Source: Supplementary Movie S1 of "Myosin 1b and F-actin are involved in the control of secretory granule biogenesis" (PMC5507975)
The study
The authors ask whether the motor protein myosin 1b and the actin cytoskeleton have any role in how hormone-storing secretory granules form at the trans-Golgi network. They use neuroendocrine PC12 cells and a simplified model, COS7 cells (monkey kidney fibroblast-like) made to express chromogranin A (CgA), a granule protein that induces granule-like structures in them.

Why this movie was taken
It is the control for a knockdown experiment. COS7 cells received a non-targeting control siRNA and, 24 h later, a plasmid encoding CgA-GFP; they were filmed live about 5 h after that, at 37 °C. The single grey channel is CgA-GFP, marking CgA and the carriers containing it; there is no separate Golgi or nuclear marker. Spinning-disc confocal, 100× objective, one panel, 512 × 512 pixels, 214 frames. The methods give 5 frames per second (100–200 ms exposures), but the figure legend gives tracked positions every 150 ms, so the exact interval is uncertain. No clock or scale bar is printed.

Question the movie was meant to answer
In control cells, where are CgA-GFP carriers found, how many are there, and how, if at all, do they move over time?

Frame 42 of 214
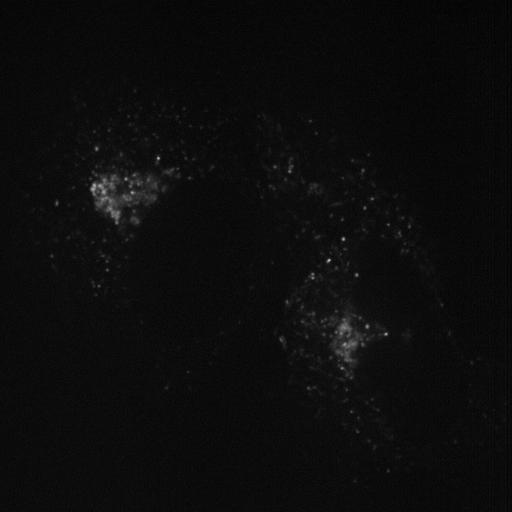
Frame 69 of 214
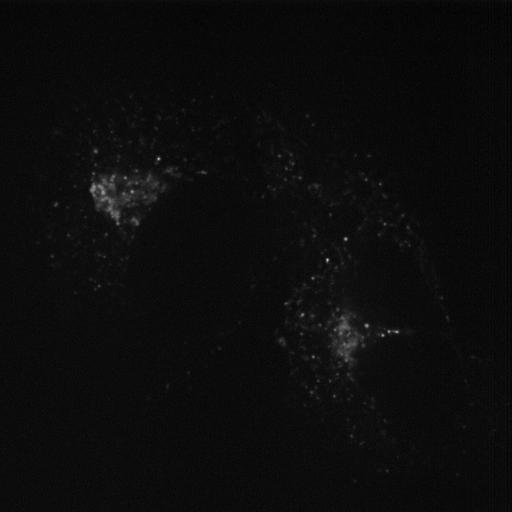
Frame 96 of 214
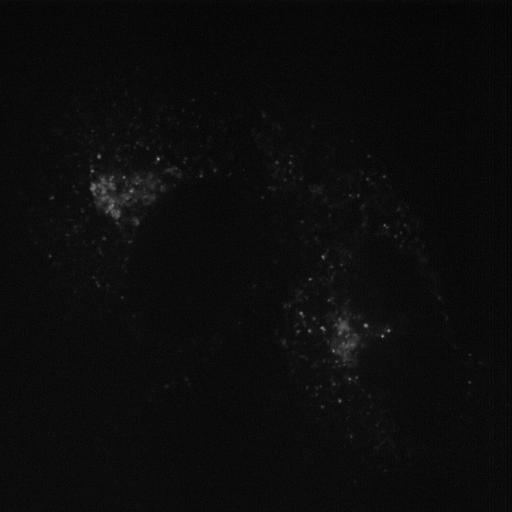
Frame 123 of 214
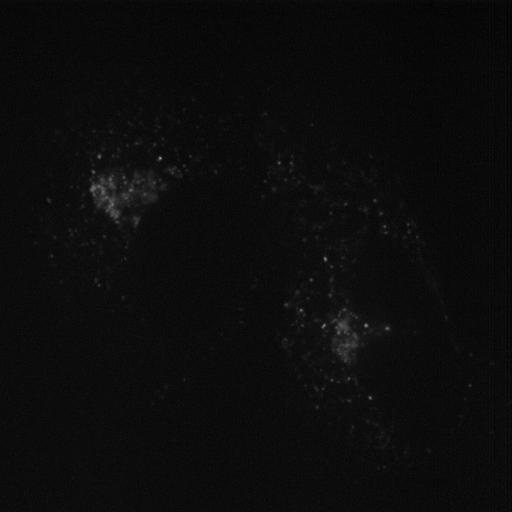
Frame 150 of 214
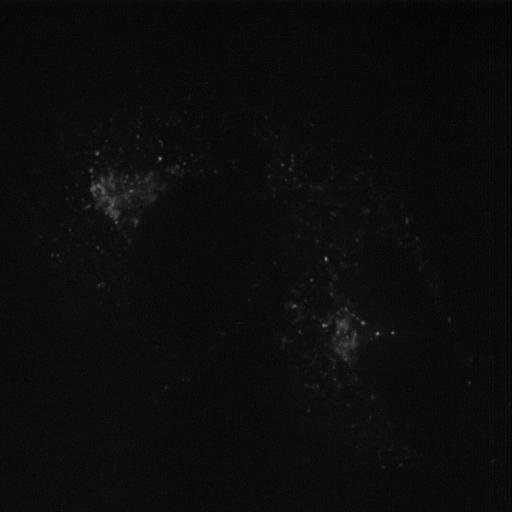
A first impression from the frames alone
Carriers share one line out of the TGN, moving both ways and stopping at recurring places. Seen: the same line carries 2-4 puncta for most of the movie. Members arrive from outside (about 54-60), return toward the TGN (101-104), are replaced from the TGN side (132-146), and shift separately (150-177). Inference: either the nuclei squeeze traffic into one lane, or a few microtubules carry pause sites that hold post-TGN carriers. The repeated stopping is not explained by confinement alone. A TGN-attached beaded tubule fits the inward arrival and separate movements poorly.

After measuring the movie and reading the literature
Cargo shuttles both ways between two nuclei
In one cell, a few hormone-cargo carriers shuttle in and out along a very narrow strip of cytoplasm between two dark nucleus-like areas, but their stopping places do not coincide more often than chance would give.

What is missing comes first. No marker shows microtubules, membranes or nuclei, so the cause of this behaviour cannot be tested here, and it was seen in one cell of one movie.

In that cell the trans-Golgi region opens onto a thin strip of cytoplasm between two dark, nucleus-like areas. The first reader saw puncta sharing the strip, moving both ways and stopping at recurring places. The first two parts hold; the third is unsupported.

A kymograph and tracking show puncta in the strip from frame 1. The longest-lived waits near the Golgi until about frame 26, runs out, snaps back within three frames, runs out again, lingers, and steps back at 172-176. A second goes out at 51-58 and back at 101-104. A third comes inward at 57-60. Runs cover 7-14 pixels against about one pixel of drift. Neighbours move independently from frame to frame along the strip, which favours separate carriers. Against this, the space between two of them is slightly brighter than its flanks (5.1 +- 1.3 grey levels), so haze or a faint tubule remains possible.

Some comings and goings are partly focus. The inward arrival sharpens from 5.7 to 3.1 pixels as it moves. The carrier that returned at 104 blurred beside the Golgi, and the 'replacement' brightened at that spot at 133-141, so they may be the same carrier.

Stops by different puncta fell within 1.5 pixels of each other four times, against 5.5 expected by chance. The same test finds simulated fixed sites only half the time, so such sites are not disproved.

The lane needs no special explanation. The strip is 4-7 pixels wide, so anything inside forms a line. All three lane tracks run both ways, against 22 of 107 cytoplasmic tracks (p 0.01). But among tracks equally long and far-ranging it is 10 of 22 (p 0.22), and at a stricter cut 1 of 3 against 2 of 22. With three tracks, no difference can be claimed. The best reading is ordinary two-way transport confined by geometry; motors are inferred.

Figure 3a of the paper tracks one granule in the other cell; Figures 2 and 7 show fixed cells. Repeated use of one track by distinct post-Golgi carriers is published (PMC6605799), as are pauses and reversals at microtubule intersections (PMC5482975) and with two motors alone (PMC10662051). Only the internuclear setting is left as new. It is a modest reminder that carriers beside the Golgi are not all outbound.

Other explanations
1. Fixed pause sites on one track (about 10%). For: A at 375.6 (frames 9-29) and D at 376.5 (135-167) nearly coincide; A revisits x about 391, though about 2.8 px off in y. Against: coincidences at or below chance; 'stopped' puncta creep. Power about 50%.
2. Puncta are swellings of one TGN-attached tubule (about 10%). For: faint beaded signal to the Golgi at frames 31-60; mid-gap excess A-B 5.1 +- 1.3, A-D 1.3 +- 0.4; B-C 5-frame-lag r 0.63 on 21 overlapping points. Against: opposite and independent moves, 1-frame lag r near 0. The mid-gap excess also fits out-of-focus haze of a thin strip.
3. Caged drift or nuclear sway (about 5% for the runs; likely for some slow creeping pauses). Against: runs of 7-14 px against about 1 px drift.
4. Focus changes faking arrivals and losses: true for parts of B, C and D, not for A's long in-focus excursions.

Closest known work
Nearest: PMC6605799 (passages opened). Same: kymographs show the same tracks used several times by distinct post-Golgi carriers, on a subset of microtubules. Differs: outward traffic to focal adhesions, no internuclear slot. Left as new: only the setting, CgA carriers going both ways in a slot between two nuclear areas, in one cell.
PMC5665954 (passages opened): RAB6 vesicles leave the Golgi at a few hotspots at its extremities. Differs: fission and exit, not two-way motion.
PMC5482975 (passages opened): endolysosomes pass, pause, switch or reverse at microtubule intersections. Differs: cargo; microtubules imaged.
PMC10662051 (passages opened): dynein plus kinesin-3 suffice for runs, pauses and reversals in vitro.
A search for vesicle traffic confined between nuclei showed no match (listing only).

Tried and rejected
Recurring stop sites: not above wrapped-shift or uniform nulls, about 50% power. Lane livelier than elsewhere: p 0.01 unmatched (3/3 v 22/107), p 0.22 after matching length and range (10/22), so dropped; the matched test is weak at n 3. Linked movement: 1-frame lag r near 0 along the strip; B-C 5-frame r 0.63 and A-C, A-D transverse r about 0.3 go the other way, and may include shared jitter. Continuous tubule: small positive mid-gap signal, inconclusive. Drift: too small. S2 as lane replicate: no wedge. TGN replacement: not separable from refocusing.

